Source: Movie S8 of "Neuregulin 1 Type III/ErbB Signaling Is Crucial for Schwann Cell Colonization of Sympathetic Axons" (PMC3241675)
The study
The authors explant superior cervical ganglia (sympathetic ganglia) from mouse embryos onto collagen gels and add nerve growth factor so that axons grow out. They film Schwann cells, the glia associated with these axons, and test how blocking signalling or cell division affects them.

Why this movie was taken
It is the ErbB receptor inhibitor condition, with Movie S6 as the control and Movie S10 as the cell-division blocker (aphidicolin) condition. The explant is from an E17.5 embryo; factors were added at day 3 in vitro and imaging ran from day 3 to day 4. Green is probably GFP under the human S100 promoter, marking Schwann cells and their precursors; the paper states this for the control, not explicitly for this movie. Single panel, one frame per 10 min, 74 frames (about 12 h by calculation). Scale bar 100 µm (white bar, lower right). White arrows are the authors' annotation relating to migration direction; judge movement from the cells themselves.

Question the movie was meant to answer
How do Schwann cells behave and move over time while ErbB receptors are inhibited?

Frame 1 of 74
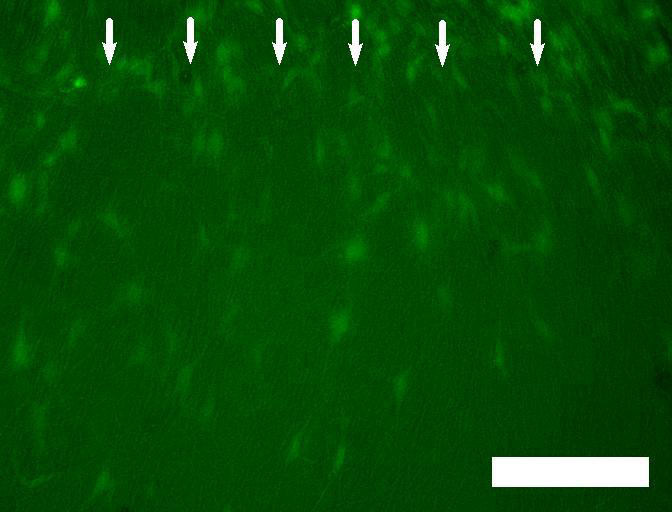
Sympathetic neurons in this explant extend axons under nerve growth factor, and Schwann cell precursors leave the ganglion to populate those axons, using them as both track and signal source. In other peripheral nerves, axons present neuregulin-1, which activates ErbB2/ErbB3 receptors on the glia and supports their survival, division and migration. With ErbB signalling inhibited, the movie asks which of these behaviours still run: whether cells keep advancing, stall, turn back or die. Because division and movement can both fill an axon field, the aphidicolin condition helps separate them.

At the start, the glia, probably marked by S100-driven GFP, have already colonised the outgrowth. They are most crowded at the edge where the arrows begin, presumably the ganglion side, and thin out to scattered single cells farther along. Many are spindles some 20–30 µm long, several with tapering processes, lying roughly along the fine striations that are probably unlabelled axons; this suggests they are still attached to and guided by axons. Others look rounder or blurred, which may reflect cells lying at other depths in the gel as much as rounding up. The gradient records migration and division before this frame, so it cannot yet show an inhibitor effect, and one frame gives no direction of travel.

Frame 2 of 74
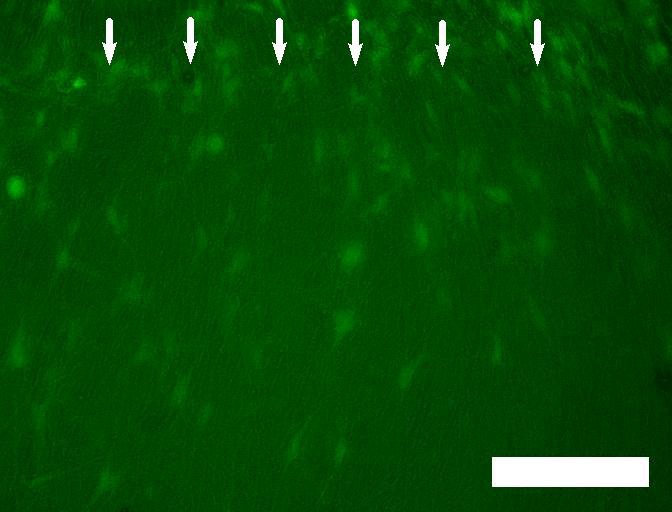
Two Schwann cells on the more ganglion-side part of the field have rounded up within ten minutes. Each was a soft oval and is now a compact, brighter ball about 12 µm across with no visible processes. Withdrawing processes and loosening adhesion is how cells enter mitosis, but a dying or detaching cell can look the same. Division would not contradict ErbB inhibition, because a cell already committed to mitosis could probably finish without the signal. Two daughters would support division, and blebs or fragments would support death. A small focus shift may sharpen their outlines but does not explain the change of shape.

The other glia mostly keep their spindle shapes and places. A few shift by up to about 9 µm, and not all one way: one distal spindle moves back toward the ganglion while another edges outward. So these cells are still motile under the inhibitor, but one interval cannot show a net direction.

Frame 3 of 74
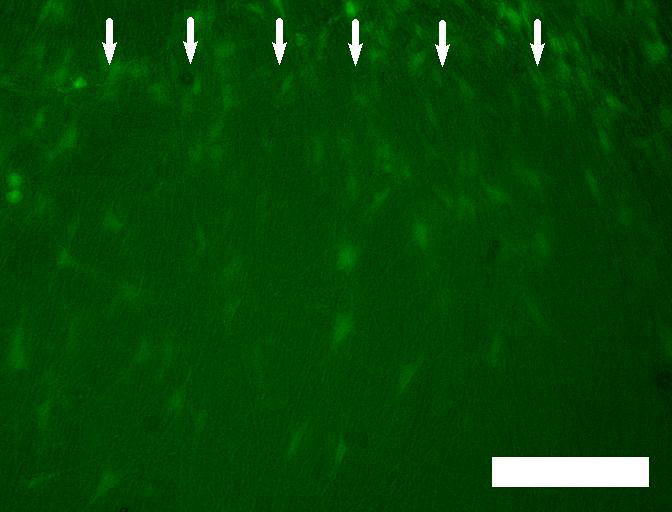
One Schwann cell has completed division under ErbB inhibition: the rounded cell at the ganglion-side flank is now two touching balls of similar size, each about 9 µm across and about 10 µm apart centre to centre. Two smooth, equal products without blebs or fragments argue for mitosis rather than death. Going from one ball to two within ten minutes fits anaphase and cytokinesis. The daughters lie roughly along the outgrowth axis, perhaps because axons oriented the mother before it rounded. The cell was probably committed to division already, so this does not show that new cells can enter the cycle without ErbB signalling.

The second rounded cell has lost its compact, bright shape, leaving faint, diffuse signal nearby. It may have divided and begun to flatten, or simply re-spread; a small focus change leaves this unresolved.

Other glia mostly keep their places, with some reshaping and shifts of a few micrometres, but no shared advance or retreat.

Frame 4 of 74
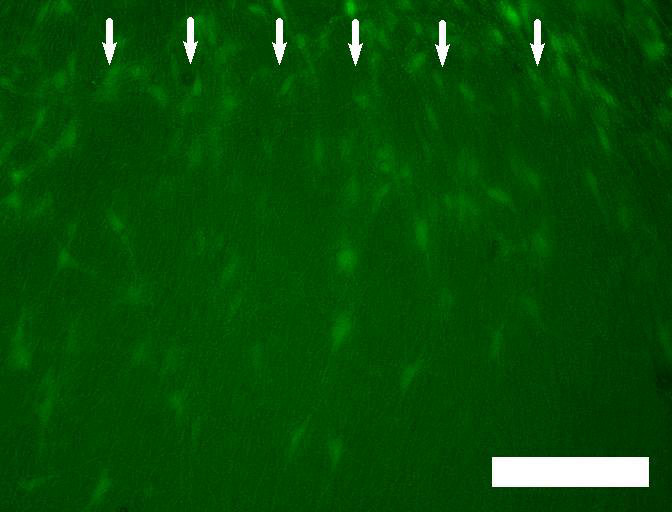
The two daughter Schwann cells are leaving mitosis and re-spreading under ErbB inhibition, which strengthens the reading of division over death. Within ten minutes both have gone from smooth, bright balls to dimmer, angular bodies, and their centres have moved from about 10 to about 15 µm apart. They dim probably because the same fluorescent protein now lies in a flatter cell. Rebuilding adhesions and the actin cortex would produce such corners, so these steps apparently do not need active ErbB receptors, assuming the block is complete. Whether the daughters survive remains open.

A nearby cell farther out has changed from a broad patch to a narrow body with a thin process about 30 µm long, pointing away from the ganglion. It may be probing along an axon, though sharper focus could have revealed an existing process. A small bright body near the ganglion side has disappeared, perhaps detached or out of focus. Most other glia hold their places, with no collective advance or retreat.

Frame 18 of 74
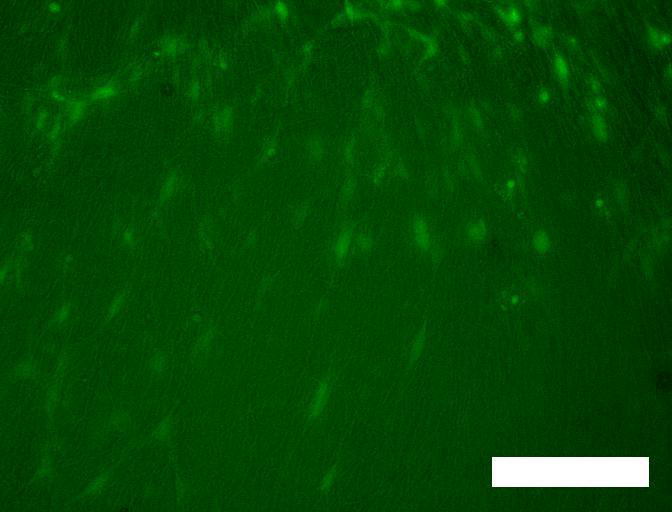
Under ErbB inhibition, some Schwann cells are still dividing while others are probably dying. Over these 140 minutes, one cell in the middle of the outgrowth rounded into a bright ball and split within ten minutes into two similar cells. They re-spread and moved apart along the axons, one about 30 µm ganglionward and the other outward. Near the ganglion-side flank, a second ball stayed round for ten minutes and then lengthened, probably while dividing. Such cells had probably passed the point where mitogen signalling is needed.

Other cells in the middle of the outgrowth and on its flank have shrunk to bright bodies about 6 µm across, some ringed by fine granules. One stayed compact for at least 20 minutes, then broke into a speckled cluster within ten. Condensation with fragmentation suggests apoptosis, unlike the smooth, equal daughters. In embryonic nerves, neuregulin on axons blocks apoptosis of Schwann cell precursors [PMC6443887]. Phototoxicity or ordinary turnover remains possible.

Near the ganglion, glia have gathered into bright, joined cords, perhaps because contacts between cells are replacing their spacing along axons. Farther out, followed cells move both ways with no measurable net advance, so motility persists without an outward bias.

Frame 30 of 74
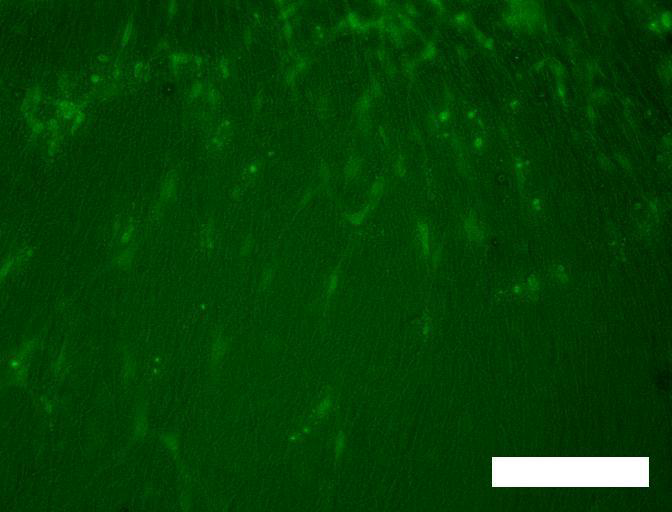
Schwann cell loss and division are overlapping under ErbB inhibition. In the first hour of this two-hour interval, at least three more cells in the middle of the outgrowth and on its flank rounded up and each split into two similar cells; a fourth probably did so. The daughters lay along the axons, and several lengthened again within 20 minutes. No clear division follows in the second hour, as if cells already committed to mitosis have finished and few others are entering it.

Meanwhile more spindles and ovals have been replaced by compact bodies and granules, now including the distal zone. There, a pair of small bright balls broke into a dim speckled cluster within about 30 minutes, and another elongated cell has a row of beads at one end. The remains on the flank persist, so some debris is cleared slowly. The joined cord near the ganglion has become a lumpy, granular network, which weakens my suggestion that contacts were replacing axonal spacing; the gathering may have been retraction before death.

The striations, probably axons, remain continuous and parallel, so injury seems largely confined to the glia. That fits neurons living on nerve growth factor while glia lack neuregulin signalling, although phototoxicity in labelled cells is not excluded. No front has advanced.

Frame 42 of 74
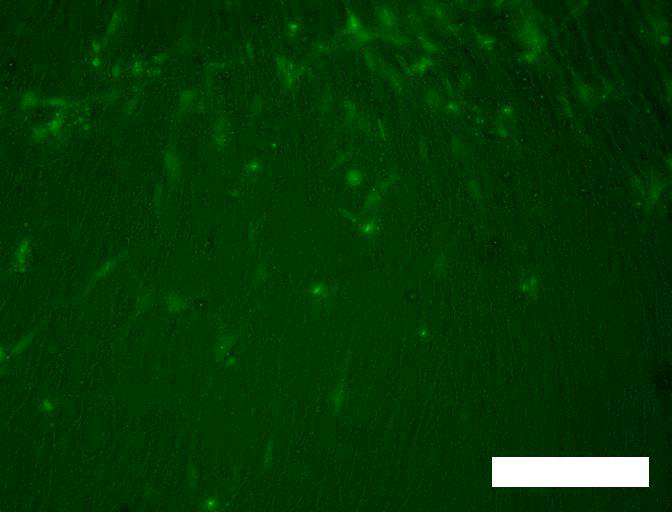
Several surviving distal Schwann cells are now moving back toward the ganglion under ErbB inhibition, so withdrawal as well as death is thinning the outgrowth. At least three axon-aligned cells have moved about 25–50 µm ganglionward within the last half hour, while nearby debris stayed put, which rules out field drift. One reached a group of bright bodies and overlapped it; now one body lies beside the cell and a bright spot appears within it, so uptake is possible but unproven. A flank spindle edges the other way, and across all followed cells the backward shift is slight. Motility therefore persists without ErbB signalling; the outward bias is probably what is lost, though the control must confirm this.

Death also reaches recently divided cells: a mid-field spindle, probably a daughter from a division in the previous interval, moved outward and then condensed within about 20 minutes into a bright body with a halo of granules. Finishing mitosis evidently does not protect a cell. Several other mid-field spindles have gone, and some remnants have vanished, so debris is detaching or being cleared.

One mid-field oval has rounded within ten minutes into a smooth ball about 10 µm across, entering either mitosis or death. The striations, probably axons, remain continuous, so their collapse does not explain the reversal.

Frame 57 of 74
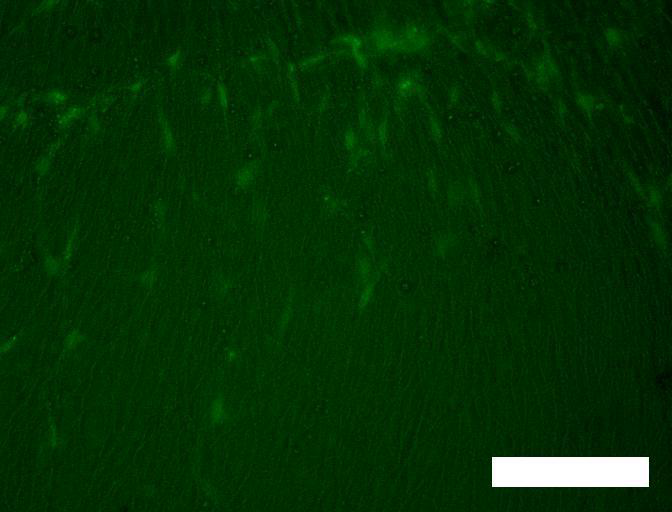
One Schwann cell has divided about seven hours into ErbB inhibition: the ball seen at the end of the previous interval stayed smooth for another ten minutes, then became two equal balls about 11 µm apart. Within ten minutes they had dimmed and separated to about 18 µm along the axons, re-spreading without fragments. The mother had probably passed its commitment point before or soon after the block. No other clear division occurs over these two and a half hours.

Most compact, bright bodies in the middle and distal zones have gone, leaving mainly dim, axon-aligned spindles; the dying cells have probably detached or been engulfed. One remnant that a passing cell overlapped earlier is still there, so contact did not clear it completely. Survivors move in both directions. In the last 30 minutes one mid-field cell moved about 20 µm ganglionward, while the most distal bright spindle shortened and moved about 30 µm outward. Direction now looks unbiased rather than reversed.

Near the ganglion, spindles remain crowded and a narrow chain of joined cells now crosses the axons, replacing the granular network. Its smooth, living cells argue against the cord being only retraction before death. Proximity to the ganglion may support survival, or new cells may arrive from it. The striations persist, so axons still offer a track.

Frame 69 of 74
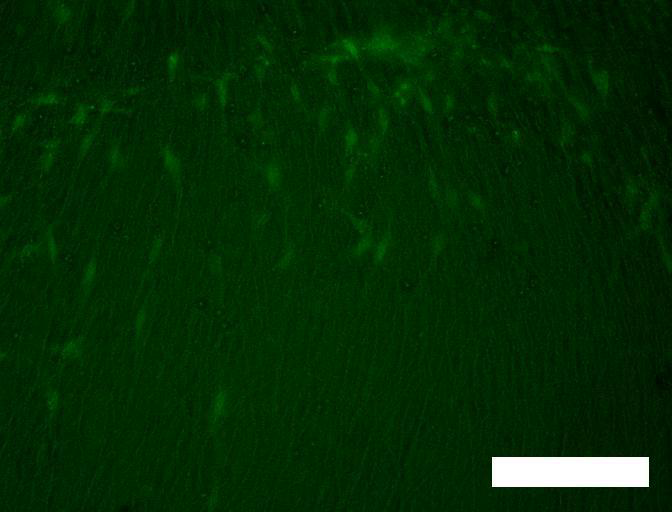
The Schwann cell population is now nearly static in number: no clear division appears over these two hours, death has become rare, and the survivors patrol the axons without refilling the distal zone. On the ganglion-side flank, one spindle moved about 25 µm outward in the last half hour while a neighbour on nearly parallel tracks shifted about 10 µm ganglionward. Farther out, one cell travelled about 20 µm outward and another about 15–20 µm back. Such opposed movements fit bidirectional, axon-guided motility that continues under ErbB inhibition but brings little net advance. The most distal bright spindle has barely moved in that half hour.

Near the ganglion, an arched cell with a bright centre now contains a cluster of small beads. Its arms remain attached, so engulfed debris or a change of focus explains this as well as early apoptosis. A distal remnant that had stayed put for hours vanished within ten minutes with no labelled cell body over it, which suggests detachment or an unlabelled phagocyte. In mid-field, a surviving cell extended a thin process obliquely toward a last bright granule, then appeared to shorten as the granule faded. This could be debris uptake or coincidence. The axon-like striations remain continuous.

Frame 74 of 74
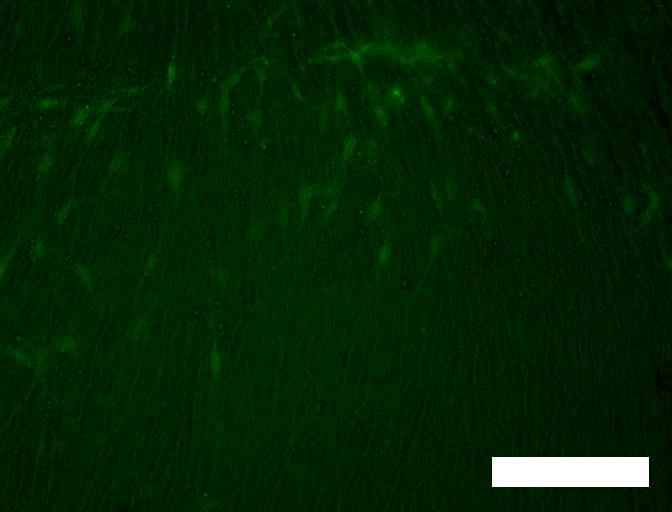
Surviving Schwann cells remain motile but undirected while ErbB receptors are inhibited, and some gather with neighbours. Over 50 minutes, the most distal bright spindle, nearly still before, moved back about 28 µm, and two mid-field cells moved back about 25 µm. About as many others edged outward, mostly by about 10 µm, so the followed cells show no net direction even though the most conspicuous moves were returns.

Contacts probably also steer the cells. A mid-field Schwann cell extended a faint process across the axons toward a neighbour, then shifted about 24 µm, mostly sideways, and lies joined to it. On the distal flank, three cells converged into a touching group. Near the ganglion, the crosswise chain looks more continuous, partly from sharper focus. In regenerating nerve, Schwann cells balance N-cadherin adhesion against repulsion on contact, and losing the repulsion leaves tight, poorly migrating clusters [PMC11052573]. Whether ErbB inhibition shifts that balance here is a guess.

The beaded cell near the ganglion now appears as one compact bright body. This could be a condensing remnant, a cell holding engulfed material or one that recovered, so death there is uncertain.

The axon-like striations persist, but the emptied distal territory is not repopulated by the end, and no division is seen.

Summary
Sympathetic neurons extend axons under nerve growth factor, and Schwann cells use these as tracks. In embryonic nerves, axonal neuregulin-1 supports survival of Schwann cell precursors [PMC6443887]. Here the glia had already colonised the outgrowth, most densely near the presumed ganglion side. At least six cells divided into two equal daughters, perhaps nine; all but one did so in the first four hours, and the last at about 7 h. From about 2 h, other cells condensed and fragmented, probably by apoptosis, first in the ganglion-side and middle outgrowth and by 3–5 h also distally. By about 9 h most middle and distal remains had gone. Survivors kept moving along the axons in both directions with no net advance, and a crosswise chain formed near the ganglion. In the distal zone, labelled cells fell by roughly a third to 40%; counts nearer the ganglion did not clearly fall. The striations, probably axons, stayed aligned throughout, so glia failed before their track did. General dimming and compression make the counts rough.

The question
Under ErbB inhibition, Schwann cells stay motile and axon-guided but lose three things: many die, division nearly stops, and movement no longer has an outward bias. Frames 3, 11, 19–23 and 44 show divisions; frames 14–34 show condensation and fragmentation; frames 42–74 show opposed movements, with a brief, slight return around frame 42. The comparison movies support this. In the control (S6), about 15 divisions are spread through to the end, few compact remnants appear, and followed cells drift outward by several µm per hour and move faster; some of that drift may be field movement. In the aphidicolin condition (S10), no clear division was found and bright remnants were fewer than here for most of the recording, so blocking division alone does not reproduce the early wave of death. These are single fields that differ in depth and brightness. Distal emptying therefore probably reflects death without replacement, plus a supply that no longer moves outward. The same group's later paper likewise states that neuregulin-1 type III/ErbB signalling promotes distal colonisation by preventing apoptosis in proximal regions [PMC3445819].

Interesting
1. Division faded rather than stopping at once. Cells probably already committed when the inhibitor was added finished mitosis, and one probable daughter then died within about two hours. I am confident of the timing, less so of the commitment explanation. Test: a cell-cycle reporter and EdU labelling at the time of inhibitor addition, scoring the fate of each daughter.

2. Glia near the ganglion form a chain across the axons (frames 46–74), where a cord had earlier become granular. In regenerating nerve, Schwann cells that lose repulsion on contact form tight, poorly migrating clusters through N-cadherin [PMC11052573]; a tissue boundary could also hold them. I am confident of the chain, unsure of its cause. Test: stain N-cadherin and axons, block N-cadherin, and look for the chain in more controls.

3. Death was visible early near the ganglion, yet that zone stayed populated. Cells arriving from the ganglion may replace losses there, or local factors may spare some. Immature Schwann cells of this age in nerves can survive without axons through autocrine loops [PMC6443887], so the death here is notable. Test: a live caspase-3/7 reporter by distance, with photoconverted ganglion glia to trace resupply.

4. Remnants disappeared, sometimes near a living cell, but one that a cell overlapped (frame 41) partly persisted for over three hours, then vanished with no labelled cell body over it (frame 63). Engulfment by Schwann cells is therefore a low-confidence idea. Test: a pH-sensitive corpse dye with confocal imaging, plus macrophage markers.

